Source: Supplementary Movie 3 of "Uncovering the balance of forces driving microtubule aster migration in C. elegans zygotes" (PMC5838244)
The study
The authors film one-cell C. elegans embryos, track the two pronuclei and the centrosomes in 3D, and use their velocities to work out the drag and forces acting on microtubule asters. They compare controls with embryos lacking particular pools of the motor dynein or the male pronucleus.

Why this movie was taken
It shows a goa-1/gpa-16(RNAi) embryo, in which the proteins that anchor dynein at the cell cortex are depleted. The strain expresses GFP::TAC-1, used to locate centrosomes. The background is a single-plane DIC image; centrosome positions from GFP fluorescence are overlaid as dots (green in these frames, although the description says blue and red). Blue circle: female pronucleus; red circle: male pronucleus; black crosses: pronuclear centres. Dots and crosses are z-projections, so they may lie outside the DIC plane shown. Anterior is left. One stack every 6 s; the clock runs from -168 s to 150 s, with 0 s defined as pronuclear meeting. Scale bar 10 µm. The file was identified by its caption and order.

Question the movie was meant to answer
How do the pronuclei and centrosomes move, and how fast, when cortical dynein is depleted?

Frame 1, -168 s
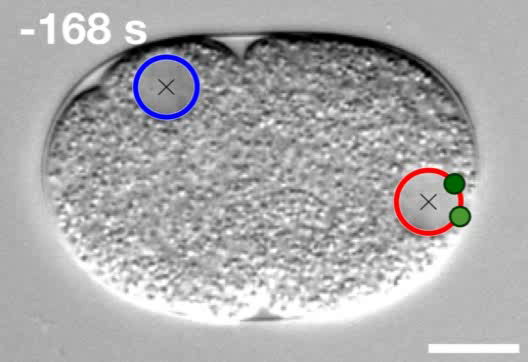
This is a one-cell *C. elegans* embryo shortly before its two parental genomes meet. The sperm brought in the male pronucleus and the centrosome pair, and each centrosome nucleates a microtubule aster. In normal zygotes, dynein on the female pronuclear envelope walks along these microtubules and draws that pronucleus toward the asters. Dynein hauling organelles through the cytoplasm is thought to pull the asters and male pronucleus toward the cell centre, while dynein anchored at the cortex by GOA-1/GPA-16 pulls on the microtubules from outside and helps separate the centrosomes. Depleting the Gα anchors should remove most of the cortical pull, so the movie tests what the remaining forces achieve against drag.

Migration has barely begun. The male pronucleus lies close to the posterior pole, and the female pronucleus sits under the anterior lateral cortex, roughly 30 µm away. Both are about 7 µm wide and clear because they exclude yolk granules. The TAC-1-marked centrosomes have already split but are only about 4 µm apart in projection, both still on the male pronucleus's cortex-facing side. The actomyosin cortex is contracting: a pseudocleavage furrow notches the embryo near mid-length and the anterior surface is indented, as expected during polarity establishment, so the depletion has not abolished cortical contractility.

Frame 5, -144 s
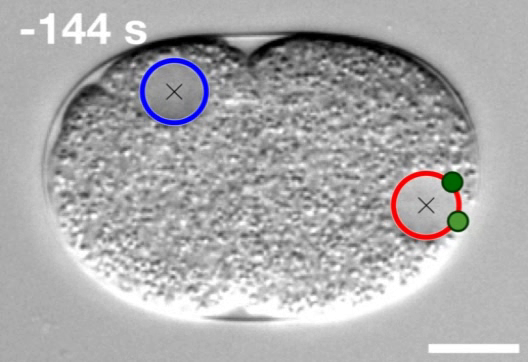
The pronuclei are still in the slow phase that precedes meeting, while the cytoplasm between them already streams toward the male. Yolk granules in mid-cell move posteriorly at about 0.05 µm/s, as in other work where cortex contracting anteriorly drives a return flow through the cell interior. The gap between pronuclear centres closes by only about 1 µm in 24 s, to roughly 31 µm, mostly because the female pronucleus moves. It first drifts about 0.5 µm inward from the cortex, then shifts about 0.6 µm posteriorly in the last 6 s. The neighbouring pseudocleavage furrow moves posteriorly by a similar amount in that same step, and the female's mean posterior speed (0.04 µm/s) matches the granules on its posterior side (0.03), so cortical contraction and flow probably carry it. This is not yet evidence of dynein walking it along captured microtubules.

The male pronucleus and its asters barely leave the posterior pole, moving about 0.3 µm anteriorly and 0.4 µm sideways. With the stream running toward them, any centring pull is weak or largely balanced. The TAC-1-marked centrosomes spread from about 3.7 to 4.5 µm, mostly in the first 6 s, and stay on the envelope's cortex-facing side. If cortical pull is indeed low, dynein on the male envelope could be spreading them, although residual cortical force or cortical flow could contribute.

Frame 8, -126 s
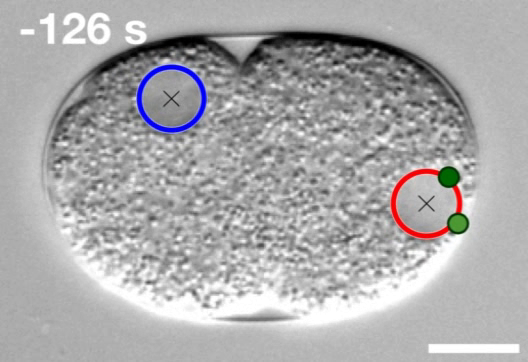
Centrosome separation continues although the pronuclei get no closer: their centres remain about 30.5 µm apart. The TAC-1-marked centrosomes spread from about 4.4 to 5.2 µm in projection, nearly all in the first 12 s, then pause. They slide apart around the cortex-facing side of an almost stationary male pronucleus, the angle between them opening from roughly 70° to 80°, so separation here does not need net aster migration. Other work credits this step to nuclear-envelope dynein together with cortical dynein coupled to actomyosin flow. With the cortical anchors depleted, the envelope pool is the likelier driver, but the movie does not exclude residual cortical pull.

The female pronucleus sinks about 0.8 µm inward and ends 0.3 µm farther anterior. Its sharpest anterior step, about 0.7 µm between -138 and -132 s, coincides with an anterior shift of the pseudocleavage furrow, while the anterior indentation relaxes. Reversing together supports transport by cortical contraction and cytoplasmic flow, rather than dynein-driven travel toward the asters.

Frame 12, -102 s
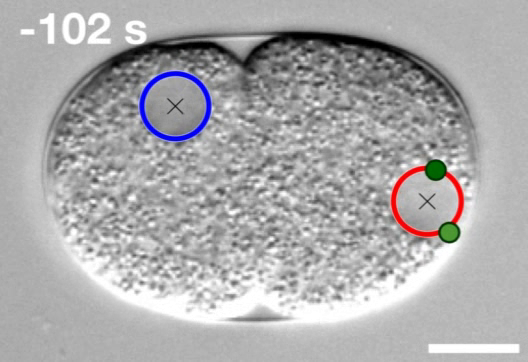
Centrosome separation now speeds up, carrying the asters from the male pronucleus's cortex-facing side toward its flanks. The TAC-1-marked centrosomes spread from about 5.2 to 7.1 µm in projection, creeping until -114 s, then widening by roughly 0.1 µm/s. The angle between them opens from about 80° to 130°, though rotation of the pair in depth could contribute.

Between -114 and -108 s the centrosomes slide about 0.6 µm anteriorly while the male pronucleus moves about 0.7 µm posteriorly, undoing its earlier anterior drift. These opposite motions suggest a largely internal force pair, probably envelope dynein walking along aster microtubules and drawing the nucleus between the centrosomes. The cytoplasm ahead still streams posteriorly at about 0.05 µm/s, so this internal flow could help push the nucleus back but cannot be carrying the centrosomes forward; residual cortical pull is not excluded. The pronucleus ends almost where it began, so centring has not clearly started.

The female pronucleus sinks about 0.8 µm inward and advances a net 0.4 µm posteriorly, still in step with the persisting pseudocleavage furrow. The pronuclear gap is just under 30 µm, with no sign yet of rapid capture by the asters.

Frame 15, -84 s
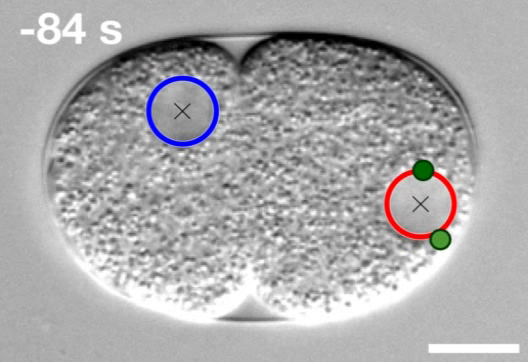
Centring has probably begun: the asters now carry the male pronucleus off the posterior cortex without the cortical dynein anchors. The midpoint of the TAC-1-marked centrosomes travels about 1.2 µm anteriorly in 18 s, fairly steadily at 0.07 µm/s, while the pronucleus follows by about 0.7 µm and slows. Mid-cell cytoplasm ahead of them still streams posteriorly at about 0.04 µm/s, so the asters advance against the flow rather than in it. Cytoplasmic dynein hauling organelles along the aster microtubules is a likely source of this pull. The asters advance faster than the nucleus, consistent with envelope dynein continuing to draw them around it: they spread from about 7.0 to 8.0 µm, and their angle opens from 130° to nearly 150°, approaching opposite sides.

The female pronucleus moves about 0.8 µm posteriorly, mostly in the first 6 s, and 0.6 µm inward. The pseudocleavage furrow shifts anteriorly meanwhile and deepens on the opposite side, so the earlier lockstep has broken. Its mean posterior speed, about 0.045 µm/s, lies within that of the granules around it (0.02 to 0.05), and it stalls at the end, so streaming explains its advance without microtubule capture. The gap falls to about 28 µm.

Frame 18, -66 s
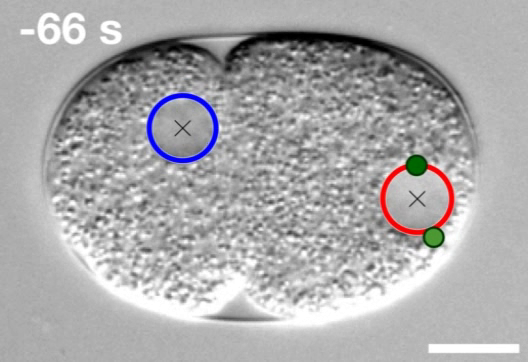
Centring continues but slows, while the asters finish taking up positions on opposite sides of the male pronucleus. The midpoint of the TAC-1-marked centrosomes advances about 0.8 µm anteriorly at a mean of 0.04 µm/s, although the cytoplasm ahead streams posteriorly at about 0.06 µm/s. The pronucleus follows by about 0.4 µm and shifts 0.6 µm sideways toward the long axis. Centrosome spacing grows only from about 8.0 to 8.3 µm, roughly one nuclear diameter, as their angle opens to nearly 160°. Envelope dynein has probably almost exhausted the distance it can separate them around the nucleus, although residual cortical pull cannot be excluded.

The female pronucleus sinks about 1.9 µm inward at roughly 0.1 µm/s with no net posterior travel, so most of the narrowing gap, now about 27 µm, reflects this motion. It outruns its surroundings: granules on its inner side move inward at only about 0.04 µm/s, and those on its posterior side move outward at about 0.06. Passive drift with the cytoplasm therefore cannot account for the sinking. The asters lie mainly posterior to it, so a straight pull toward them does not fit either. The adjacent pseudocleavage furrow slides about 1.6 µm anteriorly and could be pushing on it, but the driver is unresolved.

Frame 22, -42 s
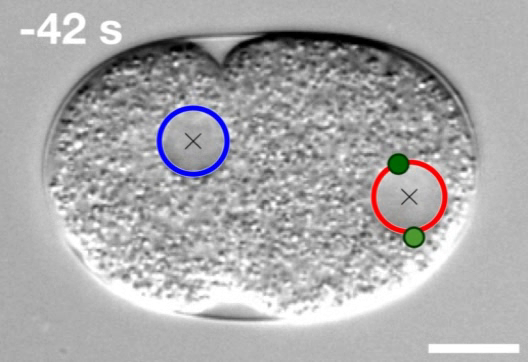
Centring picks up again, so the earlier slowing was temporary. The TAC-1-marked centrosomes keep their spacing of about 8.3 µm while their midpoint advances about 2.1 µm anteriorly at a fairly steady 0.09 µm/s. The asters now travel as a pair without further separation, consistent with cytoplasmic dynein pulling on their microtubules despite the depleted cortical anchors. The male pronucleus trails, gaining only about 0.9 µm, mostly between -54 and -48 s. The centrosome midpoint passes from about 0.9 µm posterior of its centre to about 0.3 µm anterior, so the asters probably lead and the nucleus is towed as cargo.

The female pronucleus moves about 1.2 µm posteriorly, beginning after -60 s, and 1.4 µm inward. The pseudocleavage furrow beside it drifts slightly anteriorly and the opposite one shallows, so cortical drag is a weaker explanation. Its mean posterior speed of 0.05 µm/s only slightly exceeds that of nearby granules (0.02 to 0.04), so streaming may still supply much of that part, whereas its inward speed, 0.06 µm/s, exceeds theirs. Microtubule capture is now more plausible, but not yet shown. The gap falls to just under 25 µm.

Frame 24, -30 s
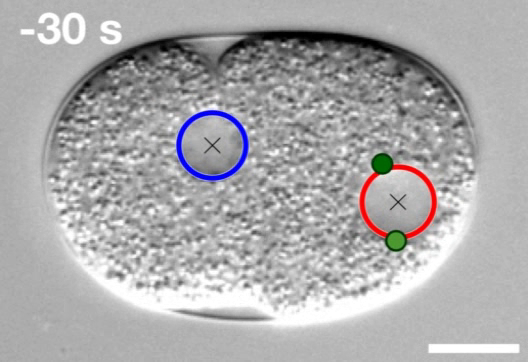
The female pronucleus has probably been captured by the asters, and dynein on its envelope now appears to be walking along their microtubules. It travels about 2.1 µm posteriorly in 12 s, speeding up from roughly 0.1 to 0.25 µm/s, with only 0.5 µm of inward drift. Its path now points between the two centrosomes, while the adjacent pseudocleavage furrow drifts slightly anteriorly and the opposite one shallows further, which makes cortical transport less likely.

The asters accelerate too: the TAC-1-marked centrosome midpoint advances about 1.9 µm, at roughly 0.13 then 0.19 µm/s. This shared acceleration suggests mutual pulling, since dynein tugging the female pronucleus inward also pulls the asters forward, probably adding to organelle-based centring. The male pronucleus advances about 1.2 µm and shifts 0.6 µm sideways, so the centrosomes now lead its centre by about 1 µm, strengthening the towed-cargo interpretation. Centrosome spacing rises slightly, to about 8.6 µm, and the pronuclear gap falls to about 21 µm.

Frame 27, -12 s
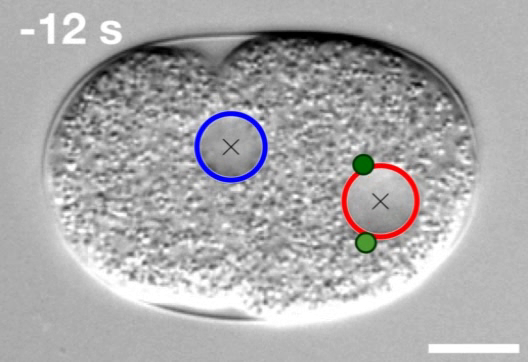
The asters and female pronucleus keep converging, but unevenly. The female pronucleus surges about 1.4 µm posteriorly in the first 6 s, stalls until -18 s, then resumes at about 0.14 µm/s, possibly as dynein on its envelope gains and loses microtubules. It now lies posterior to the adjacent pseudocleavage furrow, which widens but barely moves, further weakening cortical transport. With almost no net inward movement, it may be pulled mainly by the nearer aster.

The TAC-1-marked centrosome midpoint advances about 2.7 µm, continuing at roughly 0.12 µm/s through the stall, then reaching 0.2 µm/s as the female pronucleus restarts. Organelle hauling by cytoplasmic dynein probably sustains centring, with mutual pulling adding bursts. The male pronucleus gains only about 1.9 µm, so the centrosomes now lead its centre by about 1.7 µm, consistent with towing. The farther aster advances most, turning the pair nearly perpendicular to the long axis. The pronuclear gap falls to about 17.5 µm.

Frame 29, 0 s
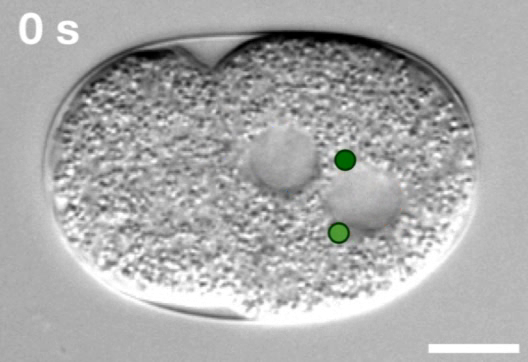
The female pronucleus makes its final dash into the asters, so pronuclear meeting clearly goes ahead with the cortical dynein anchors depleted. It speeds up from roughly 0.4 to 0.6 µm/s, although its centre at 0 s is estimated from the yolk-free area because tracking marks end. Near the centrosomes microtubules are denser, so more envelope dynein probably engages. Its path points between the two asters, suggesting that both now pull. The pseudocleavage furrow drifts slightly anteriorly, which argues against cortical transport.

The midpoint of the TAC-1-marked centrosomes keeps advancing at only about 0.2 µm/s. Equal and opposite pulling could produce this unequal motion if the asters, with the male pronucleus in tow, meet greater drag. The male pronucleus follows at about 0.16 µm/s, lagging by roughly 2.3 µm, while centrosome spacing narrows to about 8.1 µm. The pronuclear centres are now about 10 µm apart, with a thin strip of granular cytoplasm still between the envelopes, so the nuclei have met without being visibly pressed together.

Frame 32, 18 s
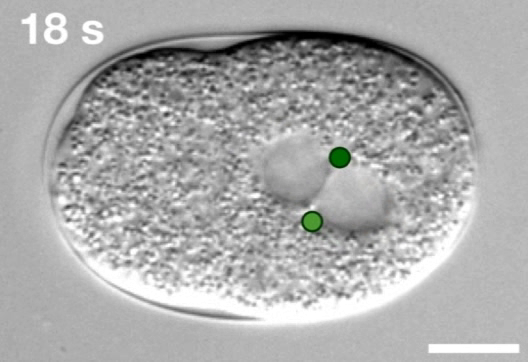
The two pronuclei now join into one complex, with an aster seated at each end of their shared contact. By 6 s the granular strip between the envelopes is gone; the contact then flattens and the centres close to about 7.3 µm, so the nuclei press together. The female pronucleus moves about 1.3 µm posteriorly in the first 6 s, then nearly stops, as expected once dynein has used up its path to the asters.

The midpoint of the TAC-1-marked centrosomes slows from about 0.14 to 0.08 µm/s, consistent with loss of mutual pulling and leaving mainly organelle hauling, now with two nuclei in tow. The farther aster swings about 2.9 µm anteriorly and the nearer one only 0.6 µm, tilting the pair about 20° into line with the contact. Dynein on both envelopes probably draws the asters into this groove, so this need not be the start of long-axis alignment.

The pseudocleavage furrow relaxes sharply after 6 s without accelerating the complex, which remains about 7 µm posterior of the cell centre.

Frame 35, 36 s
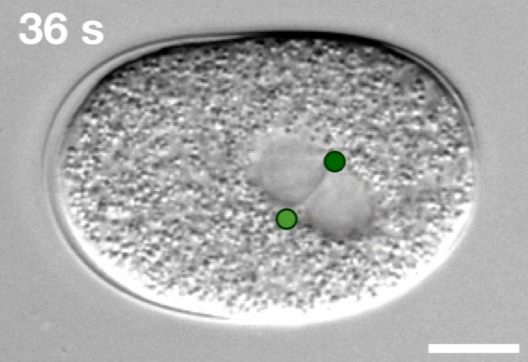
The joined pronuclei and their asters keep centring and now begin to turn toward the long axis, despite the depleted cortical anchors. The midpoint of the TAC-1-marked centrosomes advances about 1.7 µm anteriorly at a mean of 0.09 µm/s, similar to the pace just after joining. The complex remains about 5 µm posterior of the cell centre.

One aster leads, travelling about 2.8 µm, fastest in the first 6 s, while its partner gains only about 0.5 µm. The centrosome axis swings from about 66° to 51° from the long axis. Unlike the previous swing, the contact between the nuclei tilts too, which suggests whole-complex rotation. The surrounding cytoplasm circulates in the same sense: granules on the leading aster's side run anteriorly and those under the opposite cortex posteriorly, at up to about 0.1 µm/s, turning at roughly 0.3°/s against 0.8°/s for the complex. The turning asters may be stirring the cytoplasm, or cortical flow may be adding torque. Length-dependent cytoplasmic pulling in an elongated cell could generate the rest, though residual cortical pull is possible.

The pseudocleavage furrow nearly vanishes by 30 s, and the anterior cortex becomes smooth and draws back from the eggshell. The surrounding cytoplasm's net anterior drift is only about 0.03 µm/s, so flow alone does not account for the complex's travel; organelle hauling probably does.

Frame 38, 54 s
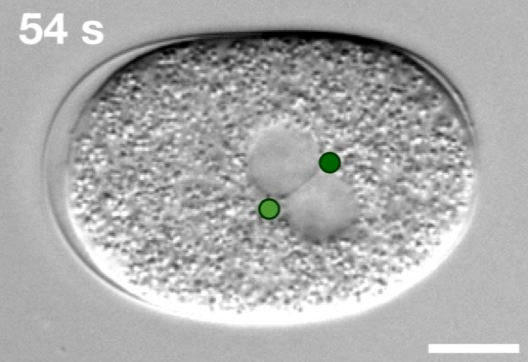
The joined pronuclei and asters keep centring while turning as one body. The axis between the TAC-1-marked centrosomes swings from about 51° to 37° from the long axis, mostly by 48 s. The contact between the nuclei and the line joining their centres turn by a similar amount, and centrosome spacing stays near 8.5 µm. This strengthens whole-complex rotation over asters sliding around the envelopes. The leading aster advances about 2 µm and its partner 0.6 µm, as length-dependent cytoplasmic pulling could produce, though residual cortical torque remains possible.

The cytoplasm's circulation strengthens to about 0.4°/s, approaching the complex's own mean of nearly 0.8°/s. It runs at about 0.1 µm/s close under the cortex on both sides, so it is more than a local swirl around the nuclei, and flow could be helping to turn them or be driven by long aster microtubules.

The centrosome midpoint moves at about 0.1 µm/s until 48 s, then almost stops, ending about 3 µm posterior of the cell centre. Centring pull should weaken as the asters become more symmetrically placed, but one 6 s step may be only a pause. The anterior cortex meanwhile draws back roughly 1 µm further from the eggshell, while the surrounding cytoplasm drifts anteriorly at only about 0.03 µm/s, too slowly to carry the complex by itself.

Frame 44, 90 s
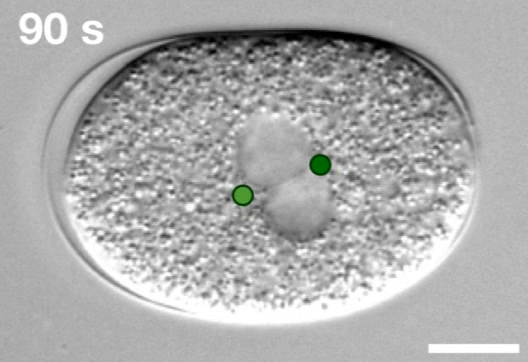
The asters and joined pronuclei keep approaching the centre and the long axis, but both movements are weakening, as expected if cytoplasmic pulling falls when aster microtubules become more evenly long on opposing sides. The stall at 54 s was only a pause: the midpoint of the TAC-1-marked centrosomes advances about 1.9 µm in uneven steps, at a mean near 0.05 µm/s against the earlier 0.1. It ends about 1.3 µm posterior of the cell centre.

The centrosome axis turns from about 37° to 22° from the long axis, at a slower average rate than before. The nuclear contact and the line between nuclear centres turn with it, so the complex still rotates as one body. The surrounding cytoplasm's circulation slows as well, to about 0.3°/s, so rotation and flow remain coupled. The leading aster gains about 2.9 µm and its partner 1 µm. Between about 60 and 78 s yolk granules line up in streaks radiating from the leading centrosome, clearest at 72 s, the first sign in this movie of long microtubules organising the cytoplasm ahead of it.

Centrosome spacing grows from about 8.4 to 9.3 µm, through slight separation or rotation out of depth. Both envelopes still look intact, and the anterior cortex has relaxed outward slightly at the pole. Residual cortical force may contribute, but full cortical anchoring seems unnecessary for this much alignment.

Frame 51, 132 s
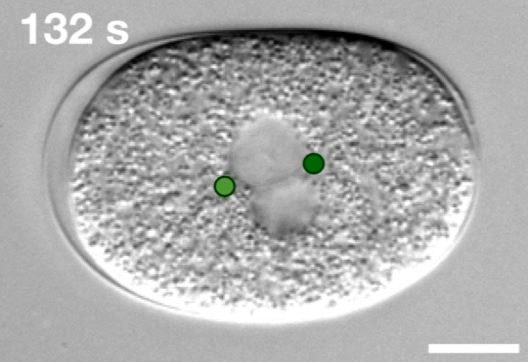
The complex of pronuclei and asters reaches the cell centre, so centring can be completed with the cortical dynein anchors depleted. The midpoint of the TAC-1-marked centrosomes advances about 1.4 µm at a mean of only 0.03 µm/s, roughly a third on the first step, and ends within about 0.5 µm of mid-length. Slowing near the centre fits length-dependent cytoplasmic pulling that balances as the asters become symmetrically placed.

Rotation also fades, from about 22° to 15° from the long axis, with most of the turn early, and the cytoplasm's circulation dies away with it, to below 0.1°/s. The leading aster gains about 2 µm and its partner 0.7 µm, partly because centrosome spacing rises from about 9.3 to 10.2 µm. This growing gap probably means the asters are being drawn apart, by organelle hauling or residual cortical pull, although rotation out of depth could contribute. Yolk granules line up again in streaks radiating from the leading centrosome by 120 s, after fading around 100 s, suggesting an extensive aster that drifts through the imaged plane. The nuclear contact remains visible, so envelope breakdown is not evident; the male pronucleus's blurrier edge may only reflect focus.

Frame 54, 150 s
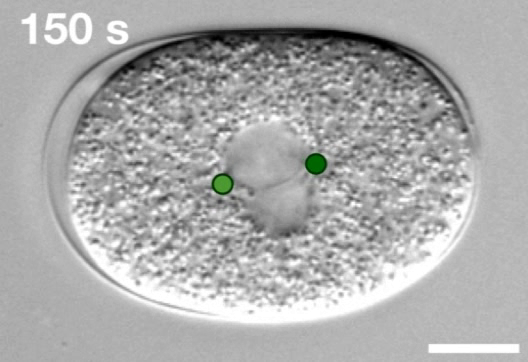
The asters and pronuclei have stopped net centring, as expected if cytoplasmic pulls toward the two ends now balance. The midpoint of the TAC-1-marked centrosomes shifts about 0.25 µm anteriorly, then returns, a change close to tracking noise, and stays within about 0.5 µm of mid-length. Rotation fades from about 14° to 12° from the long axis, while centrosome spacing rises only from about 10.2 to 10.6 µm, so the opposed pulls on the asters probably persist but yield little movement.

The female pronucleus flattens by roughly 0.7 µm and broadens toward both centrosomes, while the male's posterior edge straightens. Envelopes softening before mitosis, or tugged by the asters, could explain this, though a focus change is possible; the contact line persists, so breakdown is not evident.

Meeting, centring and near-alignment are therefore achieved in this embryo with the cortical anchors depleted. That fits cytoplasmic and envelope dynein as the main engines, but the movie reports no motor, the cytoplasm's circulation may have aided the rotation, and incomplete RNAi leaves residual cortical pull possible.

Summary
The sperm-derived asters work as a moving hub: cytoplasmic dynein probably pulls them inward, while dynein on the nuclear envelopes binds both pronuclei to them. From -168 to -66 s, the TAC-1-marked centrosomes separated from about 4 to 8 µm around the male pronucleus. The male pronucleus barely moved until about -100 s, when centring began, and it then advanced against mid-cell cytoplasm streaming posteriorly at roughly 0.05 µm/s. The female pronucleus first drifted posteriorly with this stream and the contracting pseudocleavage furrow, though it sank inward faster than its surroundings for reasons unresolved. It ran toward the asters from about -42 s, outpacing the cytoplasm, probably once its envelope dynein captured their microtubules. The asters sped up too and drew ahead of the male pronucleus, which trailed like cargo.

The pronuclei met at 0 s and pressed together by 18 s. The complex then moved anteriorly while rotating as one body, its centrosome axis going from about 66° to 12° from the long axis between 18 and 150 s. The cytoplasm circulated in the same sense at up to about 0.4°/s and stopped with it. The complex slowed as it neared the cell centre, reached by 132 s, as expected if length-dependent cytoplasmic pulls come into balance.

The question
With the cortical anchors depleted, meeting, centring and near-alignment all still occurred. The female pronucleus moved at roughly 0.1 µm/s or less at first, 0.25 µm/s by -30 s and 0.4–0.6 µm/s just before 0 s, the last value estimated by eye. The centrosome midpoint moved at 0.04–0.09 µm/s from -102 to -42 s, about 0.2 µm/s near meeting, 0.1 µm/s through 48 s, 0.03 µm/s by 132 s and almost zero by 150 s. The male pronucleus followed at up to about 0.16 µm/s.

Against the paper's single control movie, the centrosomes here start closer together (3.7 against 6.4 µm at -168 s), and the complex advances faster after meeting (3.5 against about 1 µm by 36 s) and turns sooner (51° against 79° at 36 s). This matches earlier reports that losing cortical anchoring delays centrosome separation and speeds centring, so cortical pull normally opposes it [PMC5552355, PMC7072840]. The answer stays partial: one embryo per condition, no measure of depletion, and projected speeds. The movements are clearest at -168, -84, -12, 36 and 150 s.

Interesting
Pronuclei seem to grow while migrating: the fitted male circle widens from about 7.1 to 8.0 µm between -168 and -12 s, the female from about 6.8 to 7.5. Nuclear import could be raising drag and adding envelope area for dynein. I am moderately confident; measuring a nuclear-envelope marker in 3D, with import slowed, would test this.

Cytoplasm and complex turn together after meeting, with fast flow close under the cortex, and the control's cytoplasm circulates more weakly until its own main rotation at about 100 s. Asters may stir the cytoplasm, or flow may help turn them. The circulation is clear, its cause uncertain; blocking cortical contractility after meeting would separate the two.

Centrosome spacing grows from about 8.5 to 10.6 µm between 36 and 150 s, mostly after 54 s, and by a similar amount in the control. Organelle hauling might therefore separate the asters without cortical anchors. 3D distances would exclude tilt, and reducing organelle-bound dynein or cutting microtubules between asters and cortex would separate the forces.

